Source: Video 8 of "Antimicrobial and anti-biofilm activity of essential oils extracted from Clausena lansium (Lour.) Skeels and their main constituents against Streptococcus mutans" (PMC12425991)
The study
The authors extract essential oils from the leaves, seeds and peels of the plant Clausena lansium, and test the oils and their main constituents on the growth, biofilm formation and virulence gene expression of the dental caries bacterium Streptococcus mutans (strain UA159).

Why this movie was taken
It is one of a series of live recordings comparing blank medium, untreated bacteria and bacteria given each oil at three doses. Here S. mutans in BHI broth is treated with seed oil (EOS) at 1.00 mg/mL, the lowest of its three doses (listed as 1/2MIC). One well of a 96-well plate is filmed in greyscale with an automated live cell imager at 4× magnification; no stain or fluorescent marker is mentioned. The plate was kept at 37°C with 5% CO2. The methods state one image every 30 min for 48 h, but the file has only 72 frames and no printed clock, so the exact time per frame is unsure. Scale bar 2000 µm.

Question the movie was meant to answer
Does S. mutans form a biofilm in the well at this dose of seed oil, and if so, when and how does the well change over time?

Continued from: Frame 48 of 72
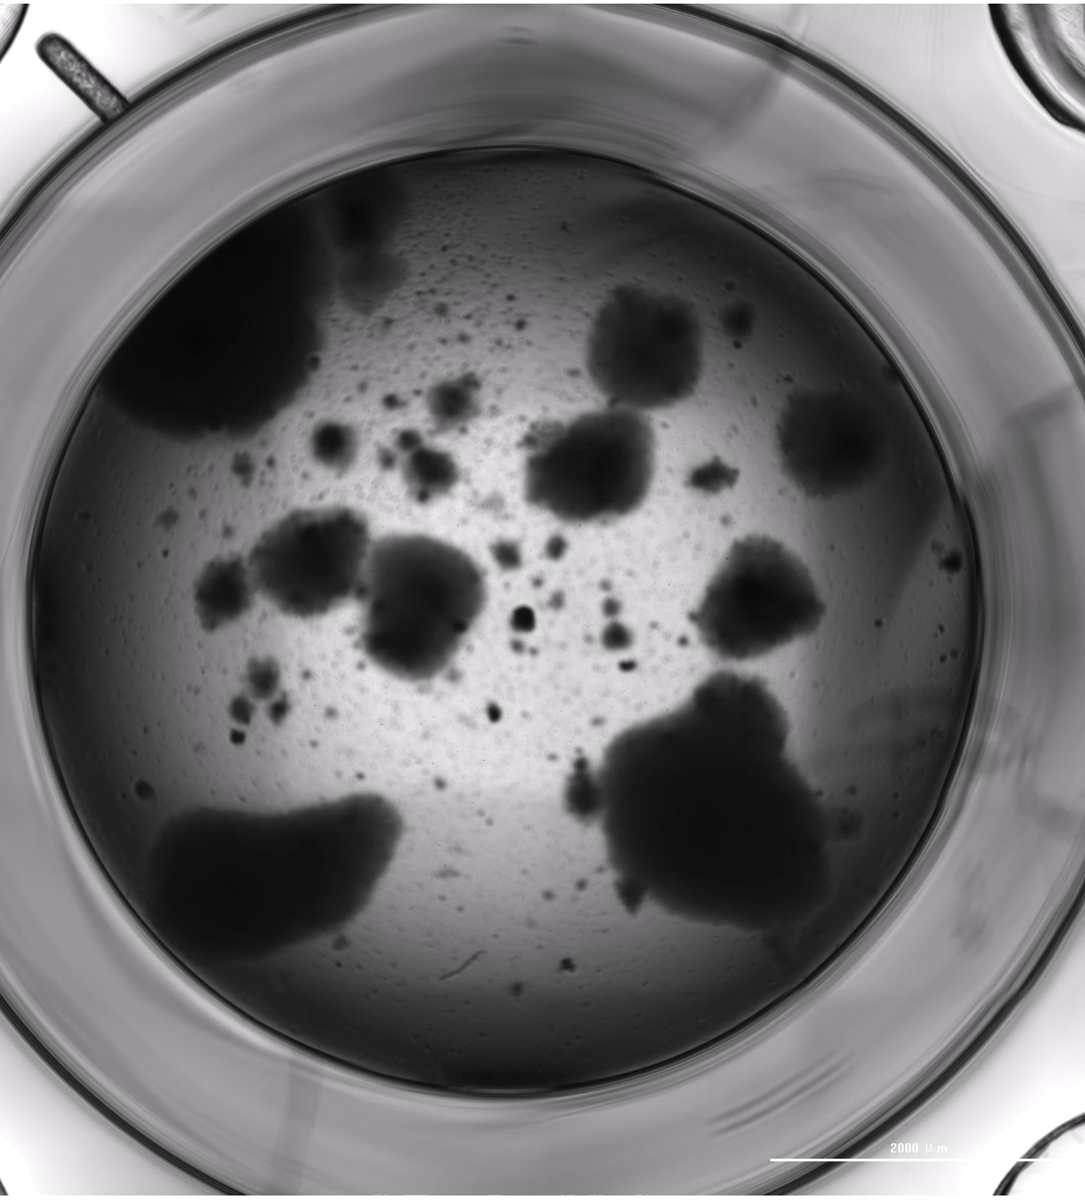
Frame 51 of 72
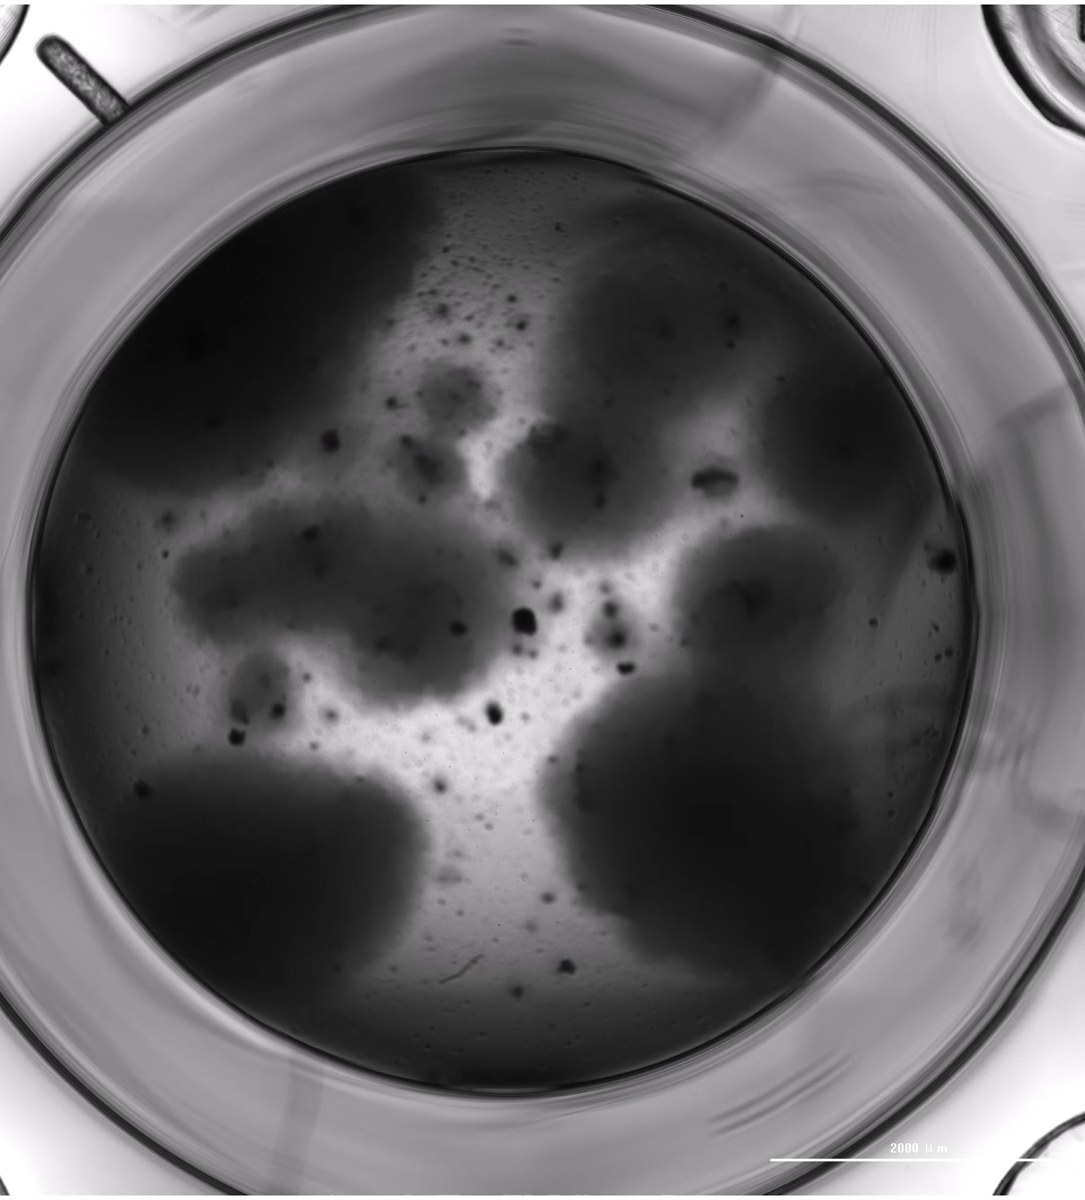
The aggregates are now spreading and fusing into larger masses, and the biofilm, if this is *S. mutans*, is becoming a near-connected layer. Mid-sized colonies widen from about 0.8 to 1.2 mm in 1.5–2 h. The centre-left group becomes one mass, the upper-right pair merges by frame 50, and the right-hand colony joins the giant below it. Total light loss across the well is still climbing steeply, so growth continues.

Their interiors, darkest around frames 47–48, now grow paler, so that small dark cores and specks show through. Growth alone should keep a colony as opaque or make it darker, so part of this expansion is probably loosening: cells and matrix slumping outward or shedding as the mass softens. This weakens my earlier explanation of growth mainly at the outer surface. The exposed cores could be the oil or debris on which the colonies were seeded, or remnants of the densest early growth.

*S. mutans* is non-motile, so its spread must come from division or passive flow. Soft outward fringes also fit a growing mould, which remains possible. Haze now fills gaps at the upper left, perhaps from shed cells, while the lower central broth stays clear.

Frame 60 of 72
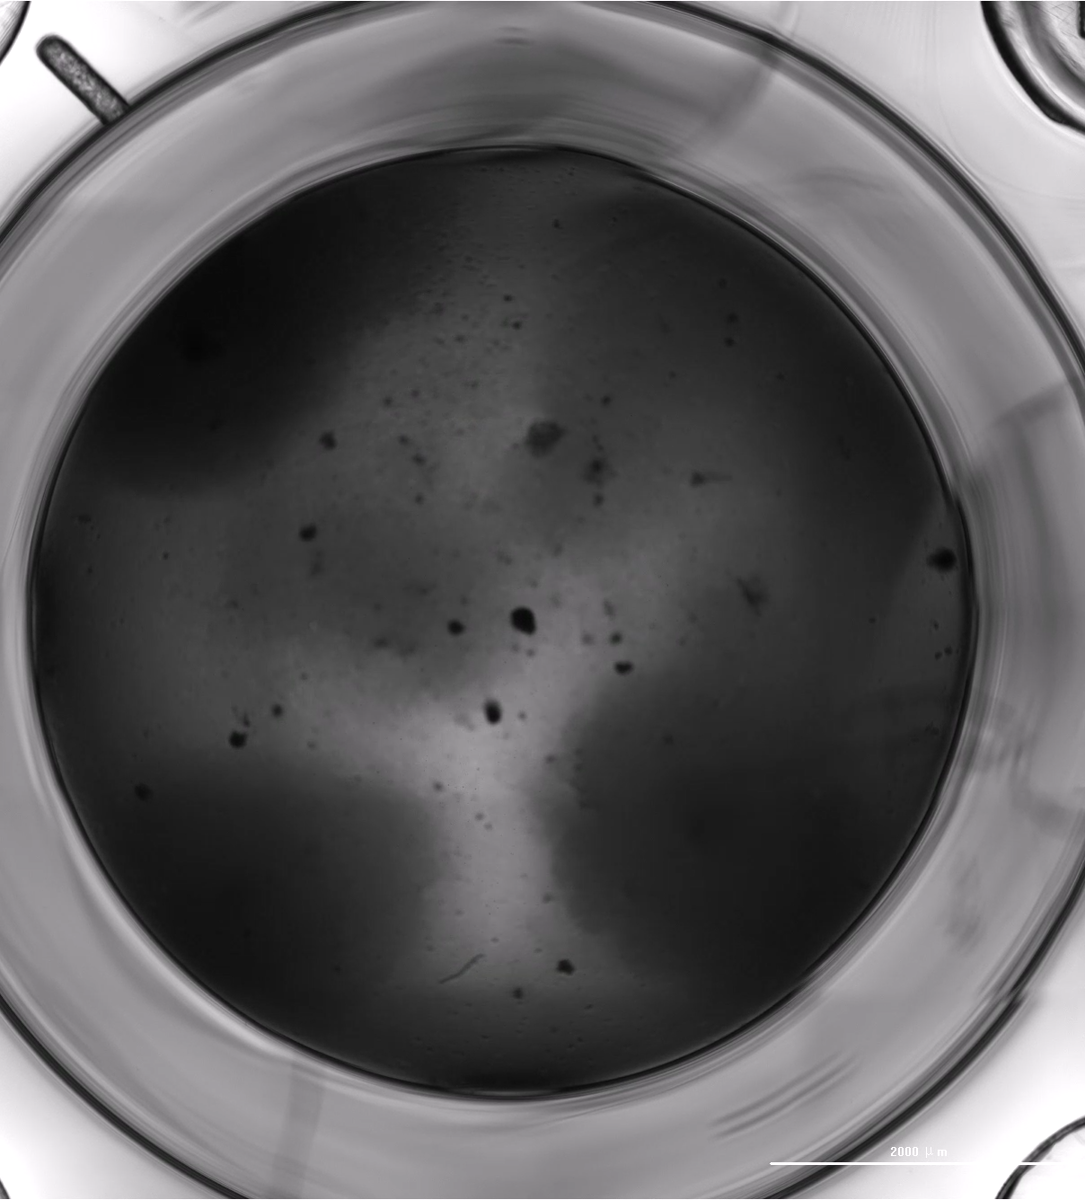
The bacterial masses are now most likely loosening into a general suspension, so cells once confined to discrete colonies cloud the broth throughout the well. The smallest clumps lose their soft halos first, by about frame 53, leaving only dark cores in place. The mid-sized colonies then blur and fade into their surroundings. The lower central channel, still clear at frame 52, darkens by about a sixth by frame 60, although the light outside the well does not change. Loss from the colonies and gain in the broth together suggest redistribution. Non-motile cocci can drift only about 0.1 mm in a few hours by Brownian motion, so slight convection probably helps.

Much of each smaller colony was therefore probably a loose cloud of cells around a founding clump. Such dissolution also makes a mould less likely.

Growth and mixing follow different clocks. Total light loss over the whole well climbs fast to about frame 52 and is nearly level from 56–57, consistent with acid or nutrient limitation, although very dark masses could hide some further growth. The clear channel instead darkens fastest at frames 57–60, as shed cells reach it. The largest masses persist at the edges. A thin floor film could be hidden beneath the haze.

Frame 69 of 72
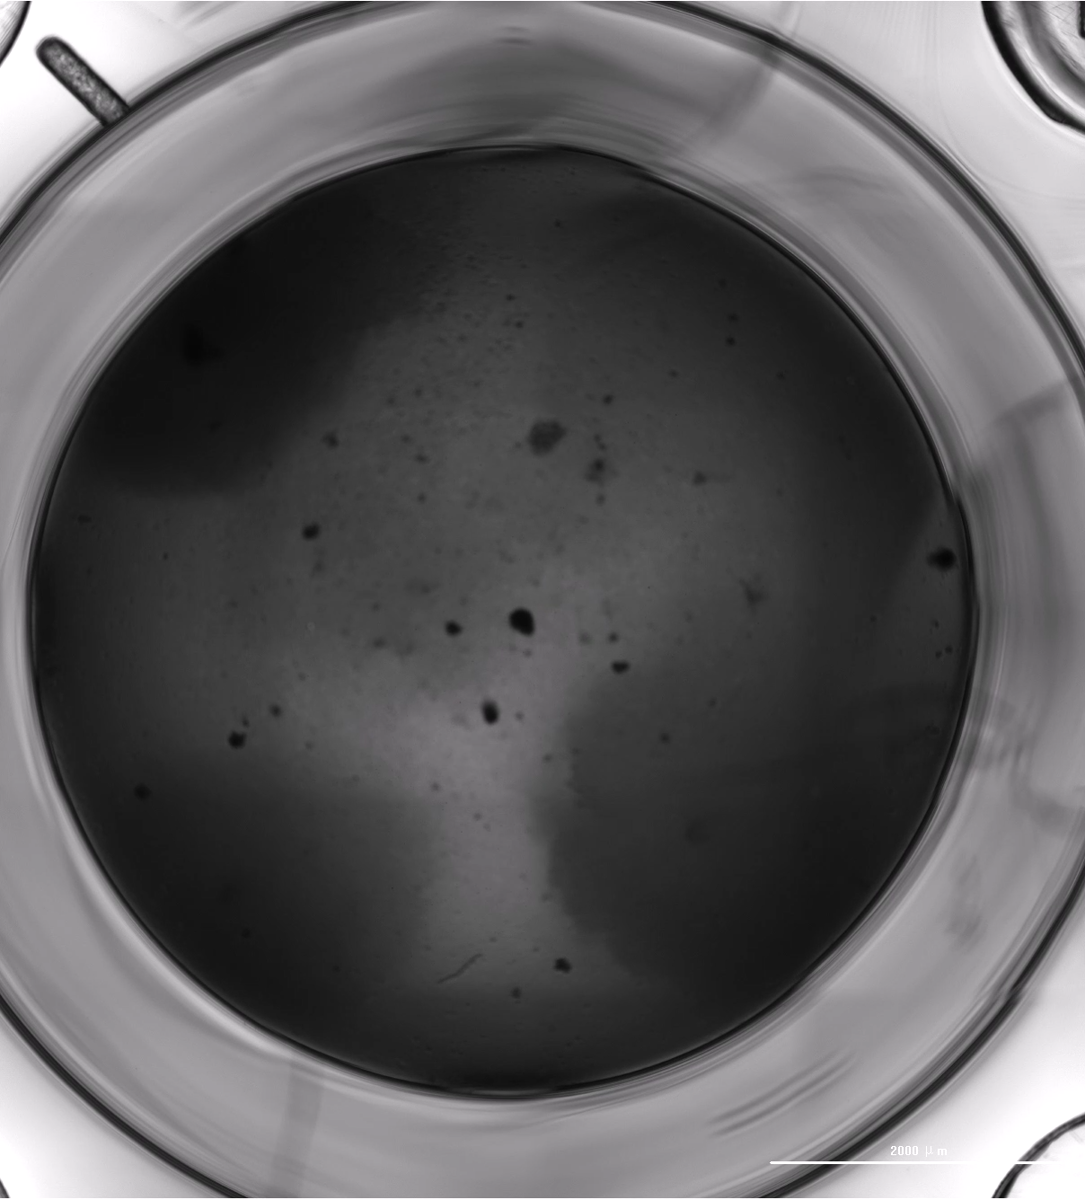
Net growth has probably almost stopped, but cells are still passing steadily from the looser masses into the broth. Total light loss over the well changes by only 1–2%, while the central channel loses another fifth of its light at a nearly even pace, the centre-left mass fades into its surroundings and the lower-left one loses contrast. The well is becoming more uniform, as slow mixing of shed cells would make it; acid and nutrient depletion probably limit further division, though neither is measured here.

The lower-right and upper-left masses behave differently. They too grow paler, but their borders stay within about 0.1 mm of the same place over 4.5–6 h, and the scalloped lower-right edge even looks crisper. A stirred suspension should blur, so these cells probably lie on the floor, with looser cells lost from above. Adhesins and matrix could hold them in a cohesive, patchy biofilm, but settled chains of non-motile cocci would also stay put.

Several faint small cores thin or disappear under the haze. The compact central discs neither grow nor dissolve, so they are either tightly bound clumps that stopped with the rest of the population or inert bodies.

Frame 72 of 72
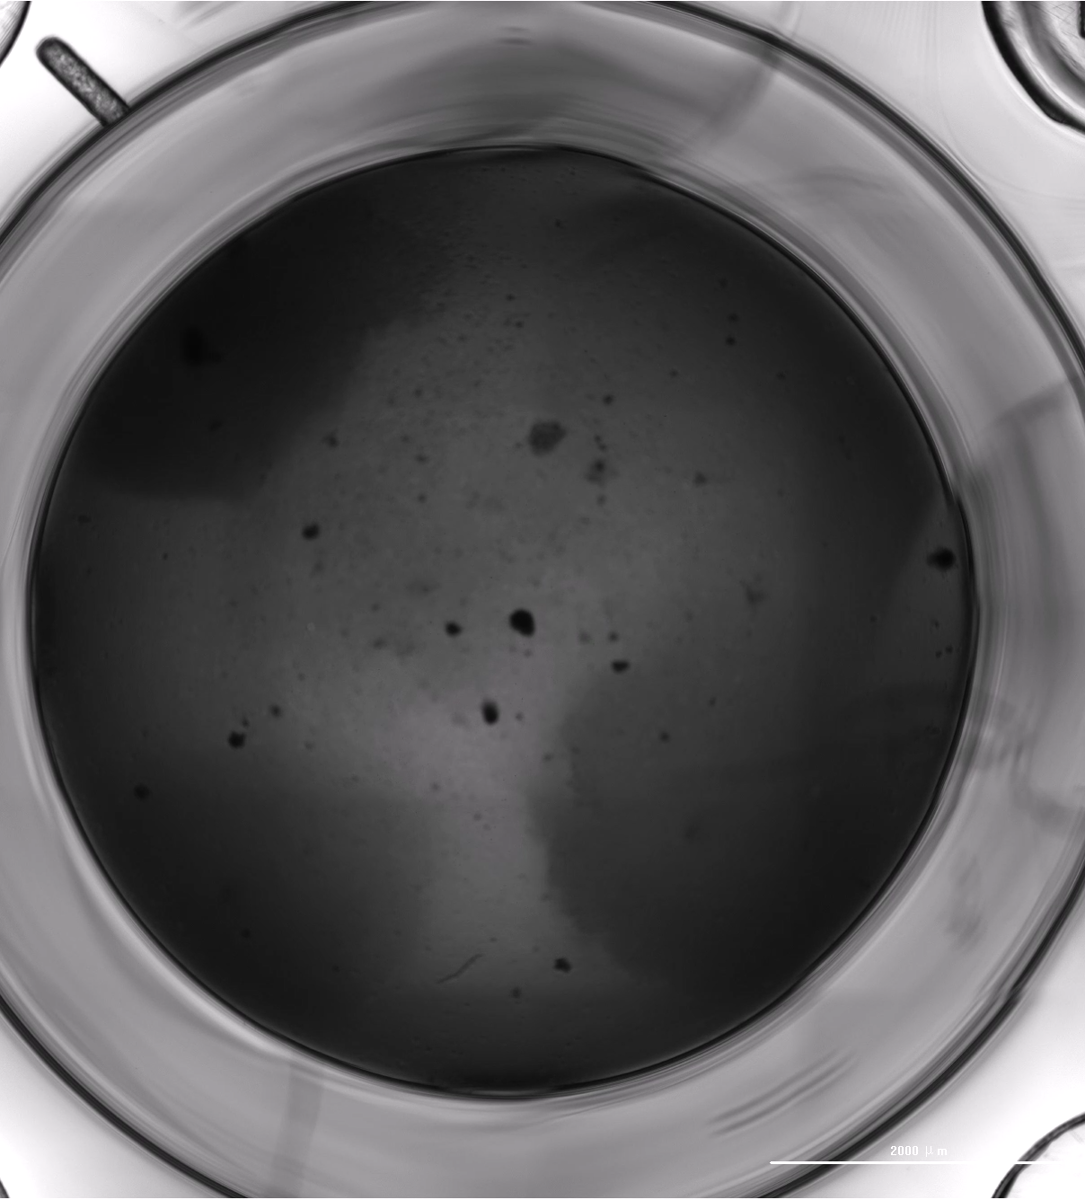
The population has not reached a complete standstill: over these last 1.5–2 h cells still redistribute, with the central channel losing about another tenth of its light at the same pace as before and the large masses growing slightly paler. Light outside the well stays constant, so this is a real change in the culture. Total light loss over the well is nearly level, so net growth has probably almost stopped, as expected when acid builds up and sugar runs out, while mixing goes on. The lower-right mass holds its scalloped border and the upper-left one its edge, which fits cells attached or settled on the floor rather than freely suspended. Optical density cannot show whether the cells are still alive, though.

Across the movie, this dose most likely permits late, patchy growth as attached aggregates. The first colony is faintly visible from about frame 22 (10.5 h, or 14 h if the frames span 48 h) and most are clear by frame 33 (16 or 22 h). They expand rapidly until about frame 51, then partly disperse into the broth. The untreated well clouds evenly within the first ten frames, so both the delay and the patchiness most likely come from the oil. A matrix stain would be needed to confirm true biofilm.

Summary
*Streptococcus mutans* normally attaches through adhesins and grows into matrix-bound microcolonies. Here it most likely does so late and at scattered sites. Times assume 30 min per frame, with the alternative for a 48 h movie in brackets. Until about frame 21, 10 h (13.5 h), no colony is visible; most cells were probably killed or arrested by oil that may disturb their membranes. The first ragged patch is faint at frame 22 and about ten are clear by frame 33, 16 h (22 h). They enlarge in place, doubling in volume roughly every 45–60 min. By frame 46, 22.5 h (30 h), the largest is about 1.3 mm wide and neighbours are fusing, as expected if daughter cells stay together. From about frame 51, 25 h (34 h), the smaller colonies loosen, leaving dark cores. Total light loss levels off by frames 56–57, so growth probably nearly stops through acid or nutrient limits. The broth between colonies, however, keeps darkening to the last frame, 35.5 h (48 h), as cells redistribute. The largest lower-right and upper-left masses keep their borders, suggesting some cells remain attached or settled.

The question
The movie answers this largely. At this dose, bacteria grow late, as anchored patches, so the oil does not abolish growth. Frame 28 shows the first lobed patch, frame 46 large anchored aggregates, frame 60 their partial loss into the broth, and frame 72 persistent masses with stable edges in broth that is still clouding. The companion movies place this well. Blank medium stays clear. Untreated bacteria cloud evenly, lose half their central light by about frame 7 against about frame 52 for this whole well, and later show a broad dark sheet with a ragged edge. At the MIC of seed oil similar lobed colonies appear only near frames 56–62, and four times this dose shows no growth. The oil therefore most likely both delays growth and turns even clouding into few patches, although each condition is a single well. Transmitted light cannot separate attached biofilm from settled or loose clumps, reveal matrix or show a thin film, and the exact hours stay unsure. A contaminant cannot be excluded, but similar colonies in the MIC well and none in the blank make it less likely.

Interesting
1. *Few founding sites.* Colonies arise separately and then expand fast, while the broth between stays clear. The first holds very roughly 10^5–10^6 cells at frame 28, assuming a compact sphere. At its measured pace, that is about what one or a few cells founding it near the start could produce, so rare survivors growing normally could explain the lateness without a long lag. Recovery of more cells as the oil evaporated is the alternative. Growth from few sites is well supported; the cause is a guess. Viable counts at intervals, sealed wells, and re-testing the MIC of regrown cells would separate these.

2. *Partial dispersal.* Small colonies dissolve while the largest keep their borders. Binding may strengthen with size or age, or only upper layers may be lost. In the peel-oil well at half-MIC, dense cores also remain while their surrounds thin out, so a tight core in a loose cloud may be a common form under these oils. Redistribution is fairly certain; the mechanism is not. Matrix and live/dead staining, washing, and added DNase or dextranase would test it.

3. *Enlarging compact discs.* The central disc widens from about 0.075 to 0.17 mm between frames 28 and 51, fastest when the colonies do, then stops with them. It has a blunt, angular outline, and the well with most seed oil has almost no such bodies. A dense, slow-growing clump, perhaps around oil, is now likelier than a merging droplet; confidence is moderate. A lipid dye with a DNA stain, and an oil-only well, would decide.

